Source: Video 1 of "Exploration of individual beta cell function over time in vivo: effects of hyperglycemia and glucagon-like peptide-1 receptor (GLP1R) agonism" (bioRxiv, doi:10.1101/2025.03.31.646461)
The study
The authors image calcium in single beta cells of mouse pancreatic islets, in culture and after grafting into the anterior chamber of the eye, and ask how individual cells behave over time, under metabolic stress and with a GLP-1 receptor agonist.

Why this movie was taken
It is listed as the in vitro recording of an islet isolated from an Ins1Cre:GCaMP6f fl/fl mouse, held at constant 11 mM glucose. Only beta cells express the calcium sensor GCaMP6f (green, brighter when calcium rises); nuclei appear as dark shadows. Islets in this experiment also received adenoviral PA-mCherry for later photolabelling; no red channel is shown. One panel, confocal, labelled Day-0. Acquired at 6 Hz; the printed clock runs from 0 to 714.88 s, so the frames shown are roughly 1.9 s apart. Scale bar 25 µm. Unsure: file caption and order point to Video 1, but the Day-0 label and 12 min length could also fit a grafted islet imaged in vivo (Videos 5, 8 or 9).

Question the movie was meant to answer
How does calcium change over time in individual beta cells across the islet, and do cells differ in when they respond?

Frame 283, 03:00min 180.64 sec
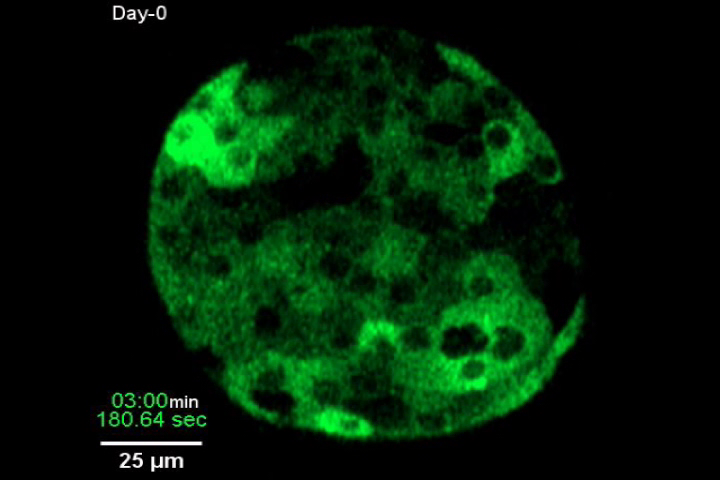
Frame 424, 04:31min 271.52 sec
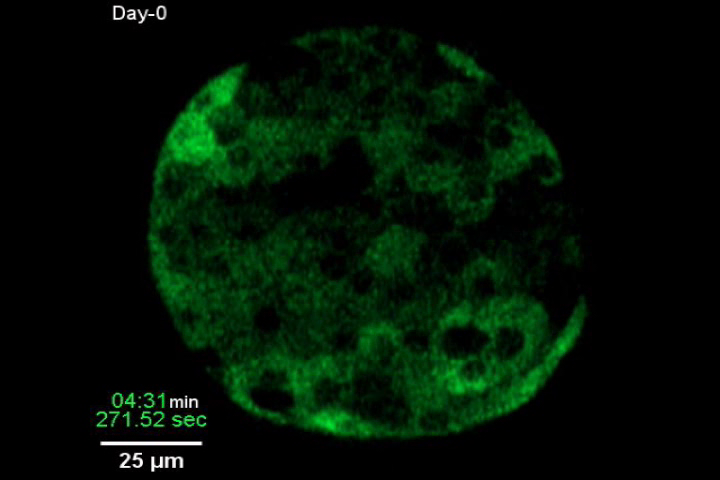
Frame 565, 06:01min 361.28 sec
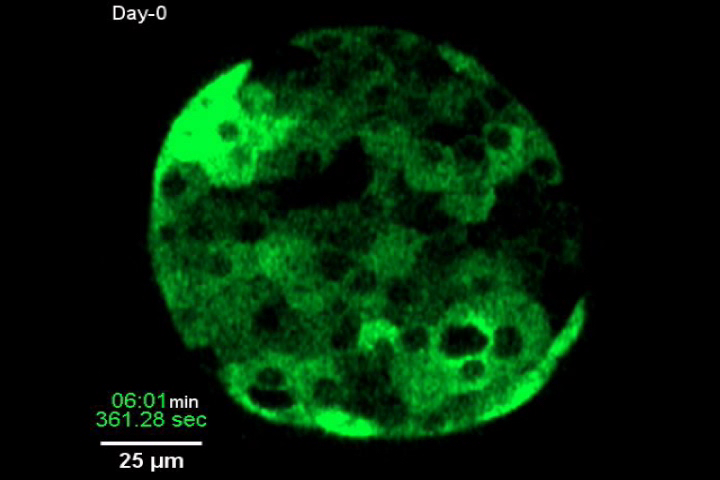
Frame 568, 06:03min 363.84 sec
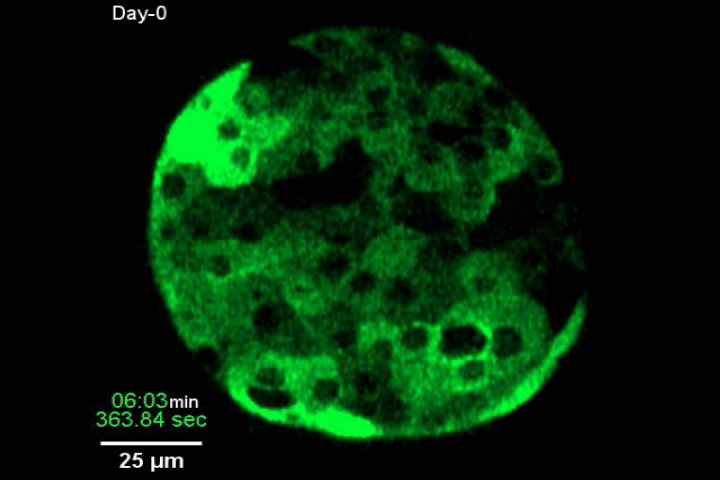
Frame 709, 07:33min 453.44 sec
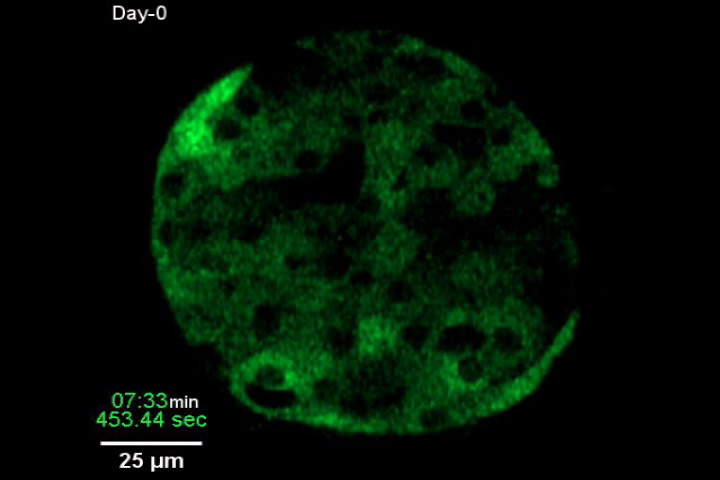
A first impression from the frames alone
Slow regional calcium elevations under the fast pulses, at different times in the two territories. Seen: the trough rises about 40% around the large holes from about 170 s and fades by about 270 s. The flank trough rises 25-35% from about 360-370 s and declines over minutes. Neither coincides with the focal step near 442 s, and each starts around strong local pulses (169-181 s; 357-371 s). Known: islets can show slow metabolic oscillations beneath fast electrical bursts. Inference: the territories may carry separate slow cycles, or strong pulses may load calcium faster than pumps and stores clear it. The second case predicts that elevation follows pulse load; the first predicts that it precedes it.

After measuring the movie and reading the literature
Minute-long calcium rises in two islet areas
In one cultured mouse islet, two areas of insulin cells had spells of stronger calcium pulses about three minutes apart, during and after which the calcium signal between pulses stayed about a quarter higher for one to several minutes; whether the pulses caused this or a slow local change caused both could not be settled.

Beta cells in this cultured islet fire brief calcium pulses every few seconds. The question was whether the floor between pulses also moves slowly, at different times in two areas, and why.

The cause is not settled. An ER-calcium or ATP sensor, a reference channel and full-rate data are needed and unavailable. The tests that could be run disagree.

The movement itself is real. From 170 s the floor rose more than 10% in 25 of 28 tiles around the large holes at lower right. It also rose in 20 of 32 tiles of the upper-left flank and 65 of 188 elsewhere. From about 360 s it rose in 25 of 32 flank tiles but only 1 of 28 hole tiles. Quiet comparison windows gave at most 1 of 28 and 1 of 32. The regional rise was about a quarter, not 40%. It persists after pulses of matched size. In the hole tissue, structure and sharpness were unchanged. In the flank the focal plane was already drifting, so part of the size and slow decline may be optical. The two areas are not fully independent, because the first episode reached both.

Pulse size rose in both episodes while pulse number did not. The reader's loading idea says strong pulses raise the floor. In its favour, hole tissue shows no earlier rise (4 of 28 tiles above 5%) and the floor lags pulse load. Against it, 17 of 32 flank tiles were already up more than 5% before the strong pulses. A flank spell of strong pulses at 80 s left no raised floor. Within an area, tiles that gained more load did not gain more floor. A simple integrator also fits the flank worse forward than time-reversed. I therefore slightly prefer a local, minute-long change of state that raises both pulse size and floor (0.45) over loading (0.35). What that state is remains inference. Separate repeating cycles are unsupported: nothing recurs in 12 minutes.

None of four other movies measured repeats the two-area pattern. The same islet a day later lacks it. A grafted islet shows a global rise of the floor as pulses grow.

Supplementary Figure 1C plots this islet: the mean floor lifts near 3 minutes, and different cells brighten near 3 and 6 minutes, but the text read does not discuss it. The nearest opened paper, PMC8021717, describes slow and fast calcium components with linked strength, the slow one mostly islet-wide. What is left is the local timing, seen in one islet: a modest new case of a known kind.

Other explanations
A. Pulse loading: strong pulses add calcium faster than stores and pumps clear it, about 0.35. FOR: no precursor in the hole (troughs 61, 61, then first large pulse 154 at 170 s); trough lags load (hole r 0.66 at +20 s vs 0.29 at -20 s; flank 0.52 at +40 s vs -0.17 at -40 s), though any slowly decaying state gives this asymmetry; whole-section tile rho 0.37 and 0.29, which mostly reflects differences between territories since it vanishes within them; video 4. AGAINST: items 1-4 above; leaky integrator explains R2 0.55 forward vs 0.28 reversed in hole, but 0.51 vs 0.72 reversed in flank over 0-435 s.
B. Two independent recurring metabolic cycles: about 0.1. Mixed slow and fast oscillations are well known, but nothing recurs within 12 min and episode 1 is shared by 20/32 flank tiles. Recurrence not testable.
C. Focal drift for the flank episode: about 0.1 as main cause, a likely contributor. Against: fast onset, regional restriction, unsaturated p90-minus-trough rising more than proportionally, 74 to 104-114. Under 0.05 for the hole tissue.
D. Unresolved pulse overlap about 0.05 (against; needs 6 Hz). Bleaching, lamp or scaling under 0.02: other regions stay flat. C and D concern the observation and overlap with the mechanism list.

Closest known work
NEAREST: PMC8021717 (passages opened), confocal mouse slices: slow and fast calcium components in the same cells, fast activity densest at slow maxima, slow component more global. Same: slow wave under fast pulses with linked strength. Left as new: two mostly local, single episodes about 3 min apart in one section, from one islet.
PMC3554663 (passages opened): fast oscillations on a plateau; transients up to 100 s with superimposed oscillations in some cells; regional activation staggered by up to 76 s at glucose onset. Differs: tied to glucose steps.
PMC4180459 (passages opened): calcium recovery depends on SERCA, NCX and PMCA. Differs: single cells, no regional baseline.
PMC10803032 (passages opened): fast, slow and mixed oscillations in isolated islets; no local baseline episode in passages read.
PMC11952499 (passages opened): same sensor at 11 mM; ER stores shape sustained waves; elevated baseline at 25 mM, not regional.
PMC5743929 (passages opened): wave outreach depends on metabolic state and coupling.
PMC11820133: abstract opening only. Liu 1998 and Beauvois 2006 seen only as citations, not read.

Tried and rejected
My first preference for pulse loading was dropped after a check: no within-territory tile relation, a high-load flank bin at 80 s with no rise, and a small flank rise before strong pulses. Leaky-integrator fit with time-reversed control failed for the flank over 0-435 s. Requiring two quiet frames left too few troughs (0-7 per window). Flank decay fit is unconstrained (tau 463 +/- 253 s). Magenta in videos 4, 5, 8 co-varies with green or moves, so it cannot normalise calcium. Full-rate frames unavailable. Focal drift rejected as cause in hole tissue, kept as contributor in flank.

